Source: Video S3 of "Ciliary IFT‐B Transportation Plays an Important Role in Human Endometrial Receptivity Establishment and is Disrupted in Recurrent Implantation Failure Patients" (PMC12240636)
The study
The authors grow epithelial organoids from endometrial biopsies of fertile women and of patients with recurrent implantation failure. They treat them with estradiol, then estradiol plus progesterone and cAMP, to imitate the secretory phase of the menstrual cycle, and examine the cilia of the epithelial cells.

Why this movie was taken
It is live imaging meant to look closely at a rounded structure on a cilium, which the authors call a cilia sphere. The caption says a red circle indicates the sphere and that a super-resolution microscope was used. The view is a single greyscale panel with no visible fluorescent colour. The red circle is an added mark, at the same image position in the first and last frames. Donor group, exact hormone treatment and day are not stated for this movie; the text discusses it with hormone-stimulated organoids. Frame interval and duration are not given, and no clock is visible. Scale bar 10 µm.

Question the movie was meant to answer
What does the circled structure look like, inside and out, and what, if anything, does it do over time?

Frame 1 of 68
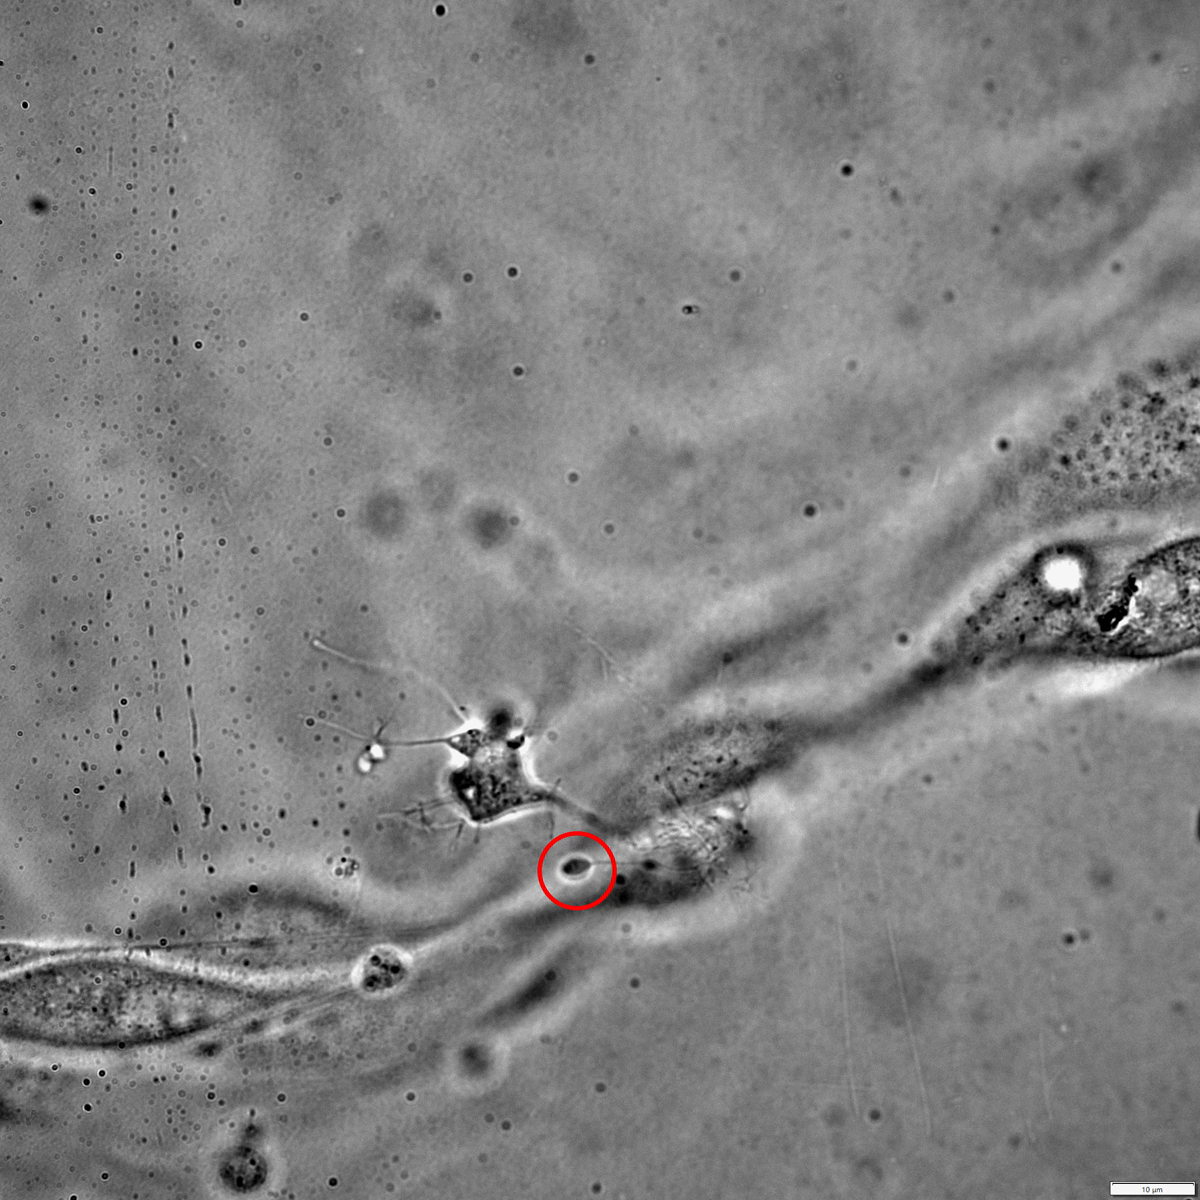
The endometrial epithelium contains ciliated and secretory cells; in other work, ciliated cells become more numerous in the estrogen-driven proliferative phase and fewer in the secretory phase (PMC11639810). A cilium is a microtubule axoneme about 0.25 µm wide, sheathed in membrane and supplied by intraflagellar transport. Because it makes no protein of its own, any large swelling on it needs membrane and contents delivered from the cell body, or trapped there. Cilia elsewhere also shed vesicles of up to about 0.5 µm (PMC9438925). The movie asks whether the circled body is such a ciliary compartment, what it holds, and whether it changes, moves or detaches.

Here the cells are stretched into elongated, granular bodies joined by long processes, not arranged around a lumen, and one small cell sends out several thin, partly branched extensions. The circled body is a smooth oval, roughly 3 by 2 µm, many times wider than an axoneme. It sits at the free end of a fine thread leading to a neighbouring cell whose surface carries many hair-like projections, and a smaller dark swelling lies on the thread about 9 µm away. The oval's dark interior and bright phase halo could mean dense contents; its blunt end holds one or two darker patches. Without a ciliary marker, the thread could be a cilium, a filopodium or a retraction fibre, and the oval a bleb, a migrasome-like vesicle or stuck material. One frame cannot show motion.

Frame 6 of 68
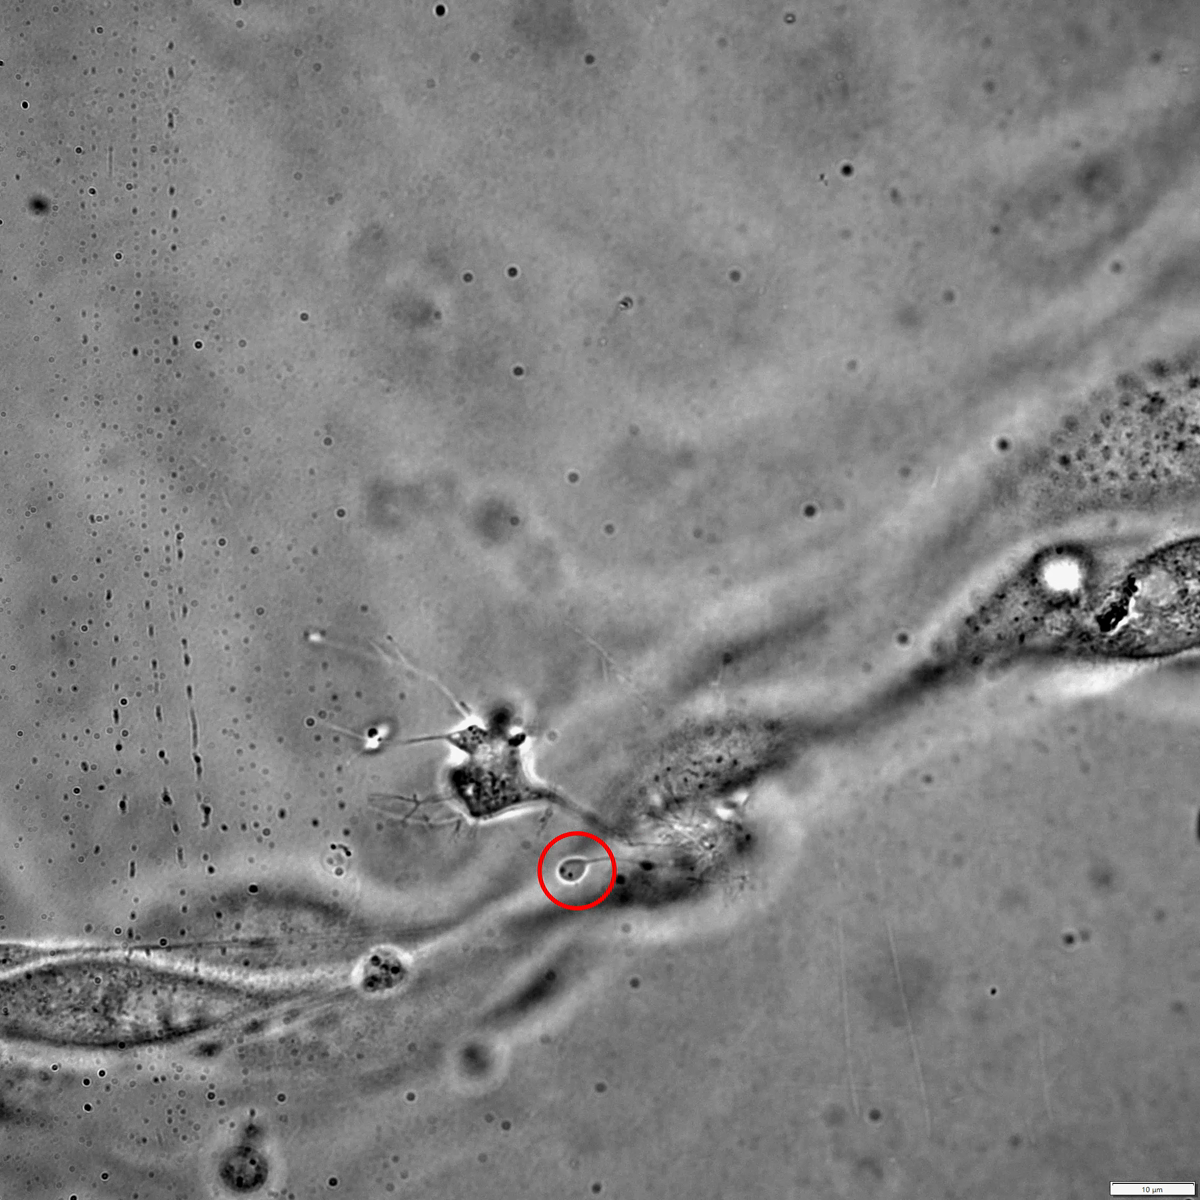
The circled body stays tethered while it swings and turns on its thread, so it behaves like a flexible, membrane-bound compartment rather than debris fixed to the substrate. Its long axis tilts by frame 4, levels at frame 5 and tilts again by frame 6, when it looks rounder and paler, with one or two dark granules inside a bright rim. The contents are therefore not uniformly dense, as the first frame suggested. Rotation or a change in height relative to focus could explain the paler look, so swelling is not shown. The thread now appears to run directly into the body's tapered edge, favouring a stalked swelling over stuck material, though this does not prove it is a cilium.

The small cell's thin extensions and the neighbour's hair-like projections also shift, while the cell bodies hold still. Thermal motion or fluid flow probably moves these flexible structures; ciliary beating is possible, but no regular stroke is evident.

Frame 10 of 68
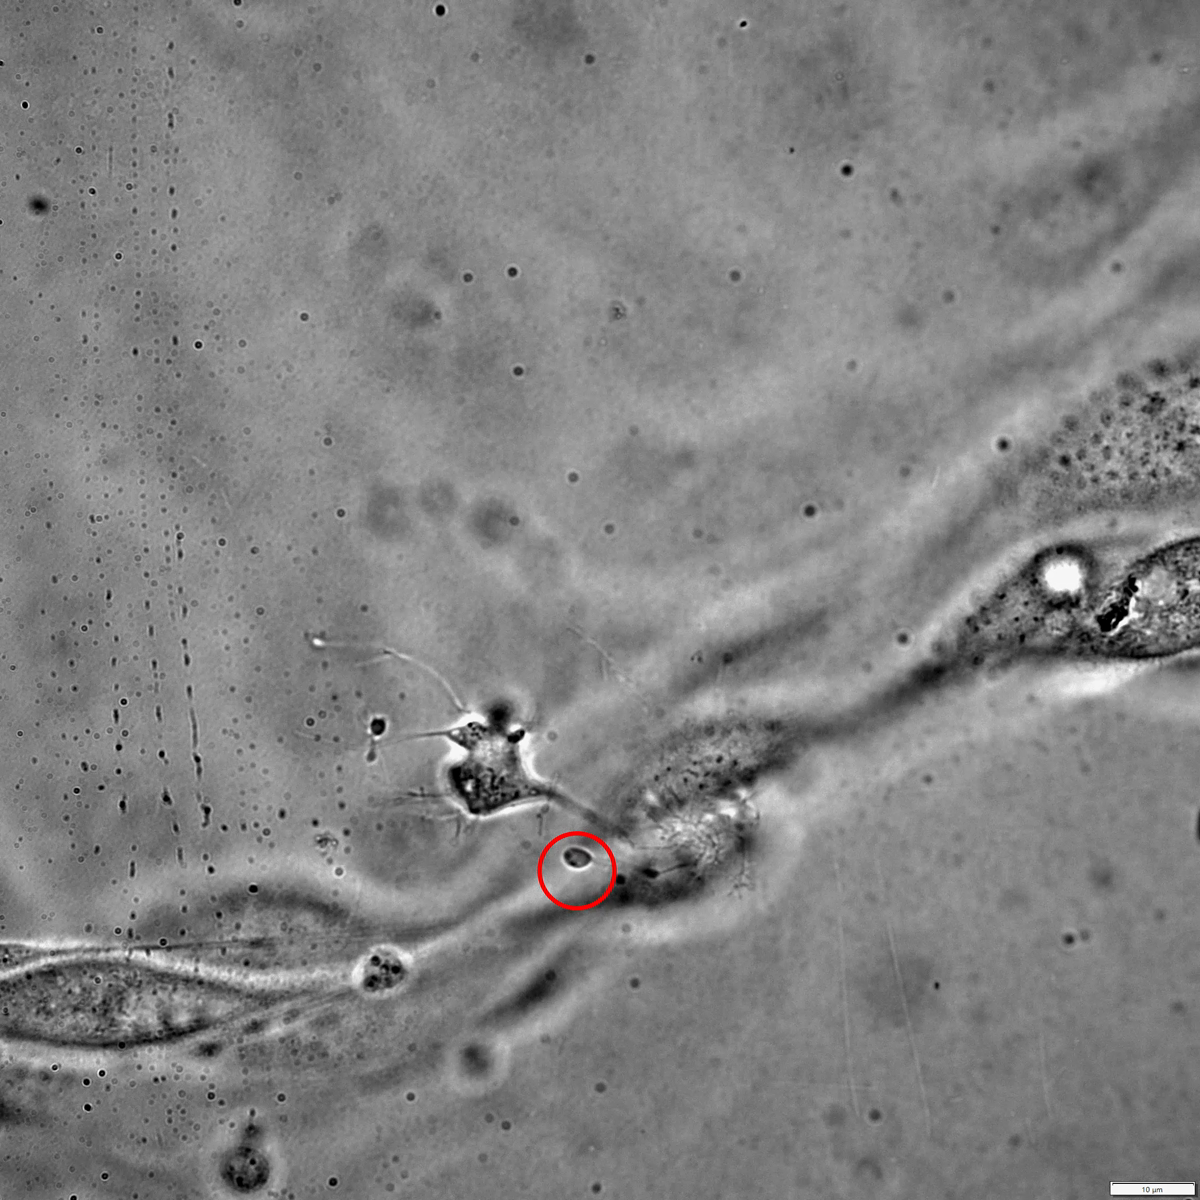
The circled body keeps moving on a leash: it shifts about 1.5 µm toward the small branched cell but does not drift away, so it is probably still tethered. Its thread is clear at frame 7, faint at frame 9 and barely resolved at frame 10, most likely because it has tilted out of focus; detachment is not shown. The body also returns from a pale, rounded profile to a smaller, darker oval. That reversal argues against the earlier paleness being swelling and favours rotation or a height change. Dark granules stay inside but change position, which fits turning of the whole body, though movement within its lumen is possible.

The smaller dark swelling sits on the same tether, which runs from the body to it at frame 7 and on toward the neighbour's hair-like projections by frames 9 and 10. As the body rises the swelling swings about 1 µm the other way, and the two stay about 9 µm apart, as expected for two points on one thread. The stalk is therefore beaded and long, which suits a membrane-rich process better than a bare cilium, though it does not exclude one. The small cell's extensions bend and carry similar bodies, so such swellings may not be specific to cilia.

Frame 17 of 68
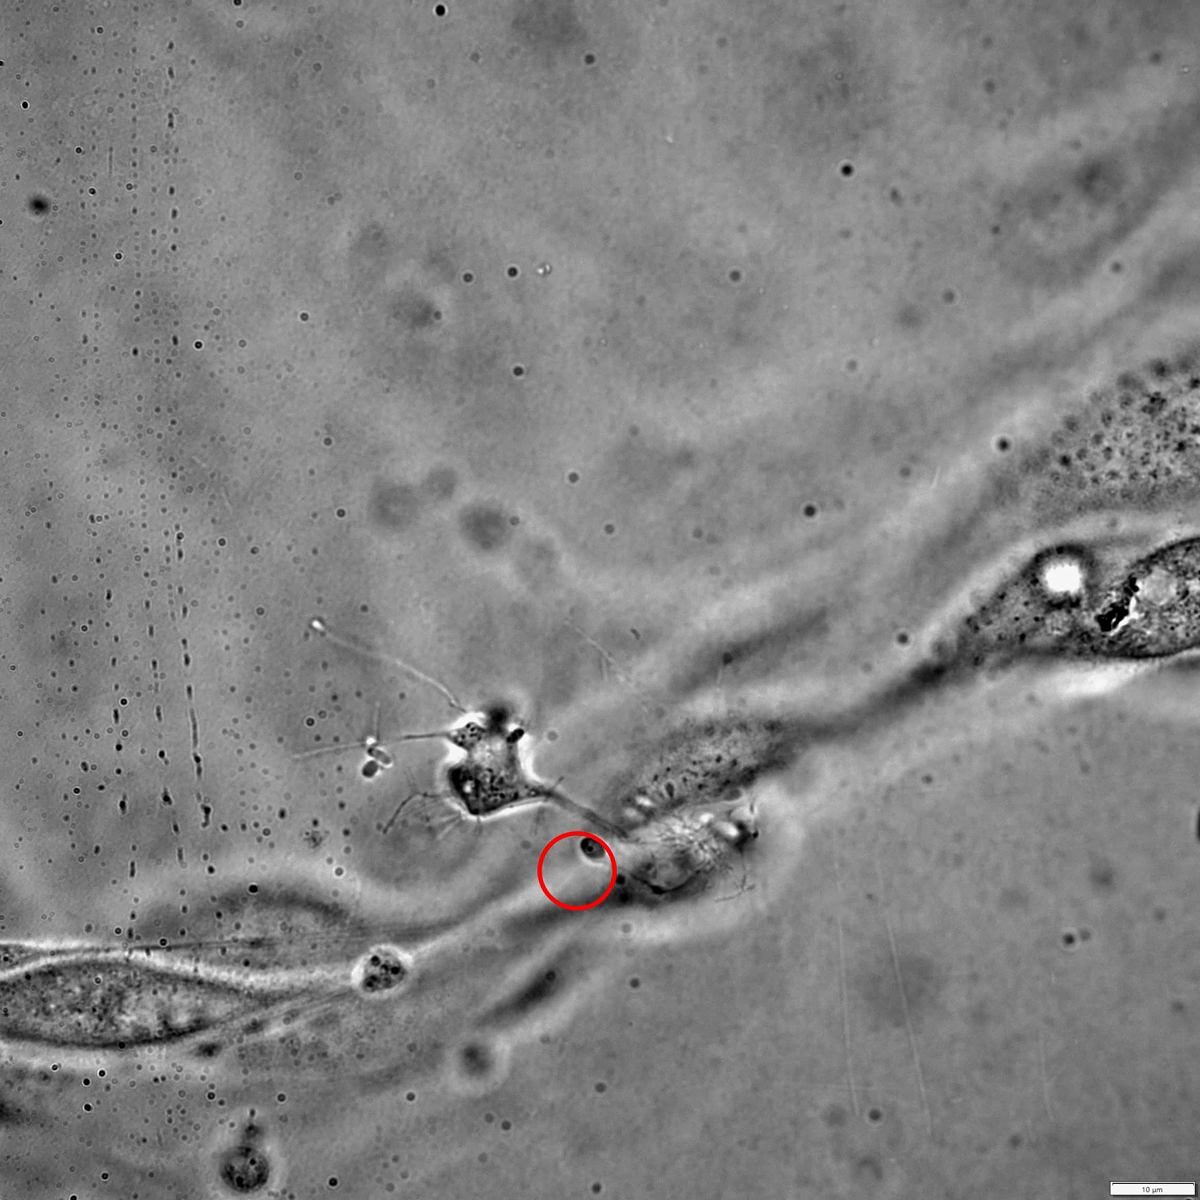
The circled body has swung about 2 µm from its frame-10 position toward the small cell's process, where that process meets the neighbouring cell, without escaping. It barely moves through frame 12, shifts between frames 12 and 16, then drops back slightly by frame 17. This bounded, reversing path fits a flexible tether, although the part of the thread nearest the body is faint and nearness to the process does not show contact. The body keeps a similar size and a dark internal granule while its profile changes, so no filling, emptying or rupture is shown.

The beaded stalk bows as the body rises: its dark swelling is pushed about 2 µm away from the process and stands out at frame 17 on a curved thread, still about 9 µm from the body. From the swelling the thread runs another 5 to 6 µm to the hair-like projections at frame 13. A stalk of at least 12 µm would be long for an endometrial motile cilium, reported as 4 to 8 µm (PMC11639810), which favours another kind of process without proving it. Around frames 15 to 17 a similar drop-shaped body stands on its own stalk over the elongated cell next to the neighbour.

The small cell's longest extension straightens while its lower fine processes bend, and the bodies on another extension turn as a cluster. These differing movements argue against whole-field drift, but thermal motion, local flow and active bending remain possible.

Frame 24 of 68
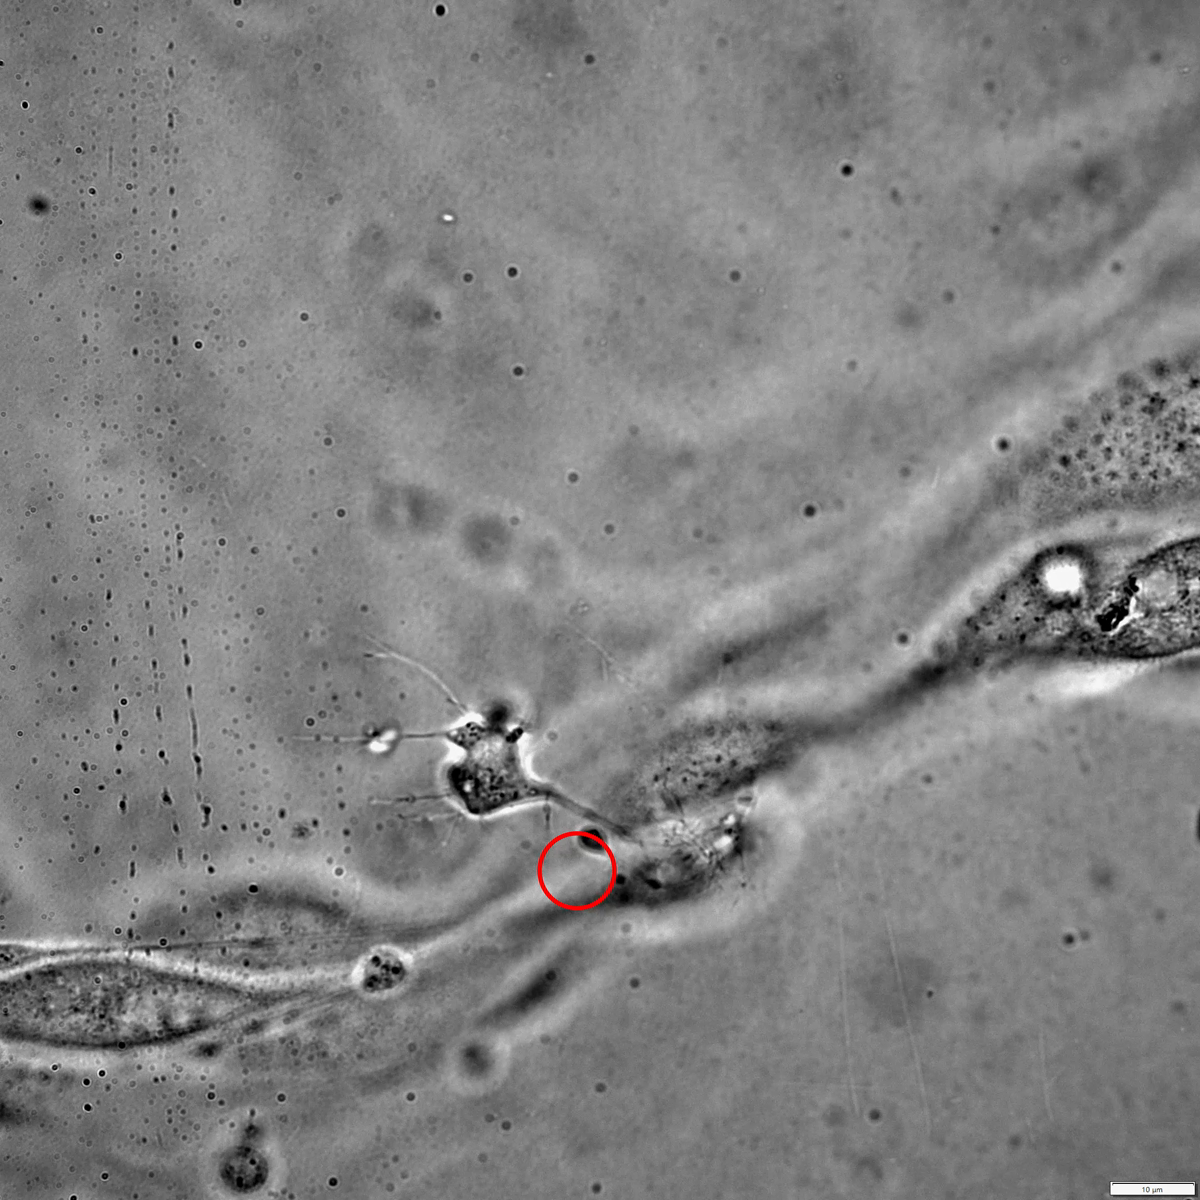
The circled body stays held beside the small cell's process, creeping only about 1 µm closer by frame 24 while it turns from a rounded profile with a distinct granule to a flatter, darker oval lying along that process. The granule becomes hard to separate from the dark interior, most simply because of the new orientation or height, so release of contents is not shown. Its slower excursion here could mean that it now rests against the process, but adhesion is a guess. Its stalk is still there: at frame 22 the thread runs from the dark swelling up toward the body's tapered side, and the two stay about 9 µm apart.

A second stalked oval, about the size of the circled one, is plain near the neighbour's far end at frames 18 to 21, so the circled body is not a unique structure in this group of cells.

The small cell's longest extension keeps its tip bead at its old distance through frame 22 while the shaft fades; the bead then disappears, leaving a shorter, forked stub in focus, which favours tilting out of the focal plane over retraction. The cluster on the next extension swings up against its shaft without dispersing. Such unsynchronised swivelling looks like passive, tethered motion rather than a coordinated ciliary beat, although sparse frame timing could hide fast strokes.

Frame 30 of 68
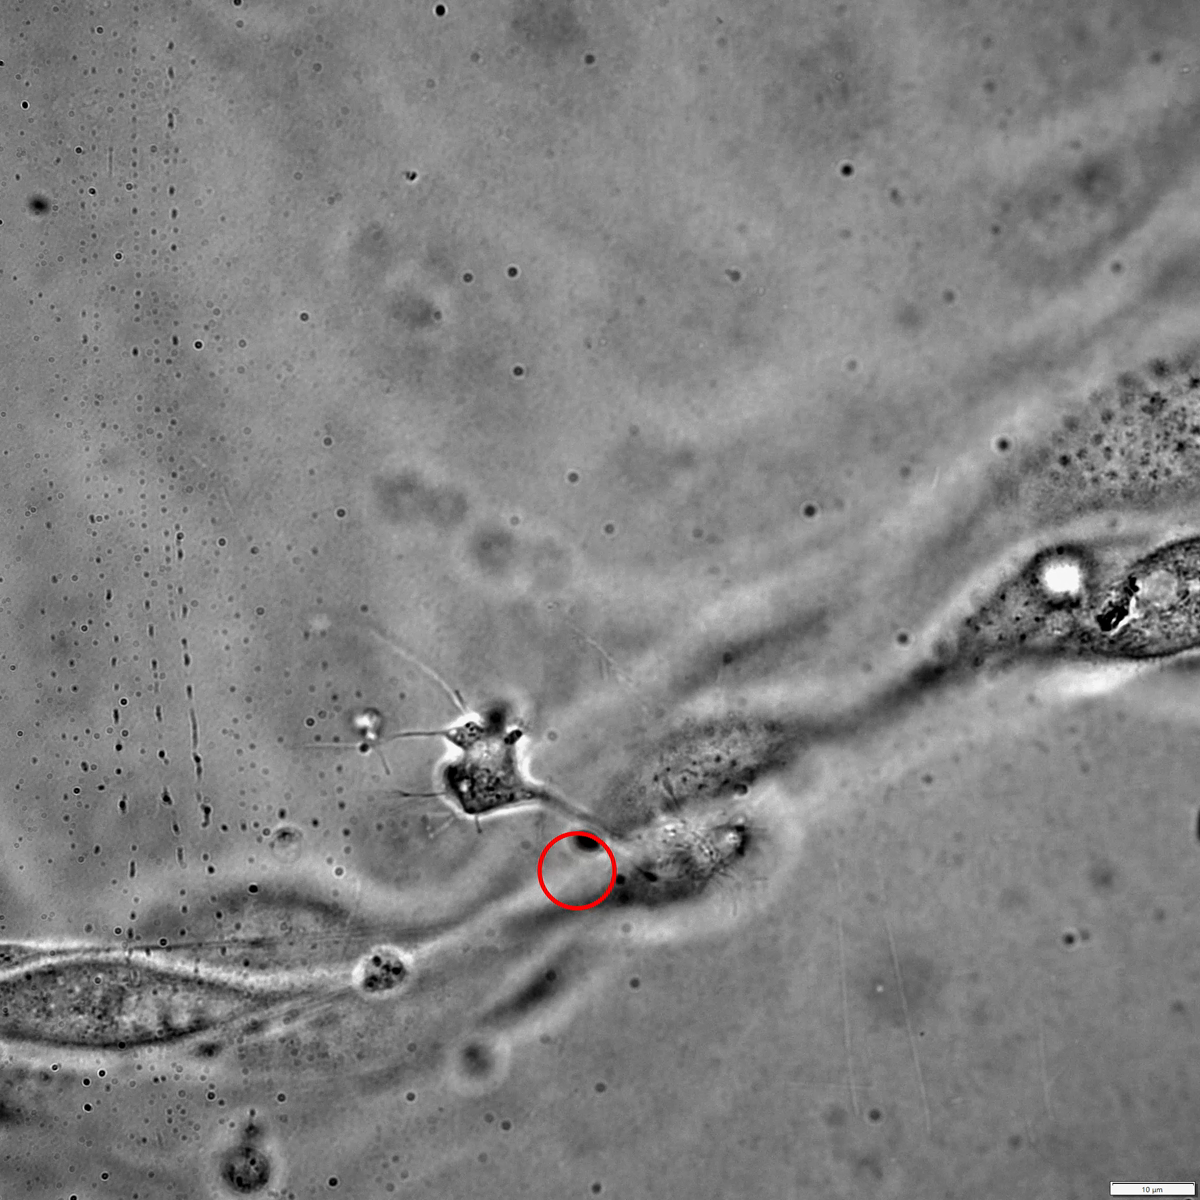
The circled body now stays almost parked beside the small cell's process. It remains a dark, flattened oval along the process through frame 30 and shifts back less than 1 µm, while nearby fine extensions keep swinging. Those extensions make weaker flow an unlikely reason for its quiet spell, so the reach of its tether, contact with the process or crowding probably limits its movement. The thread is seen at frame 27 running from the dark swelling up to the body's tapered end, so it is still anchored. The body's edge then blurs by frames 28 to 30, so it has probably moved out of the focal plane; its granules are lost to view and neither growth nor release can be judged from its darkness.

The small cell's longest extension shows its pale, blurred tip bead again from about frame 27, near its old distance. This strengthens the reading that it tilted out of focus rather than retracted. The cluster on the next extension turns, swings to the other side of its shaft and opens into several lobes with a dark bead below, so it probably consists of separate vesicles or swellings held together, seen from a new angle. The lower processes splay and bend, and the neighbour's hair-like projections change orientation without a visible shared stroke.

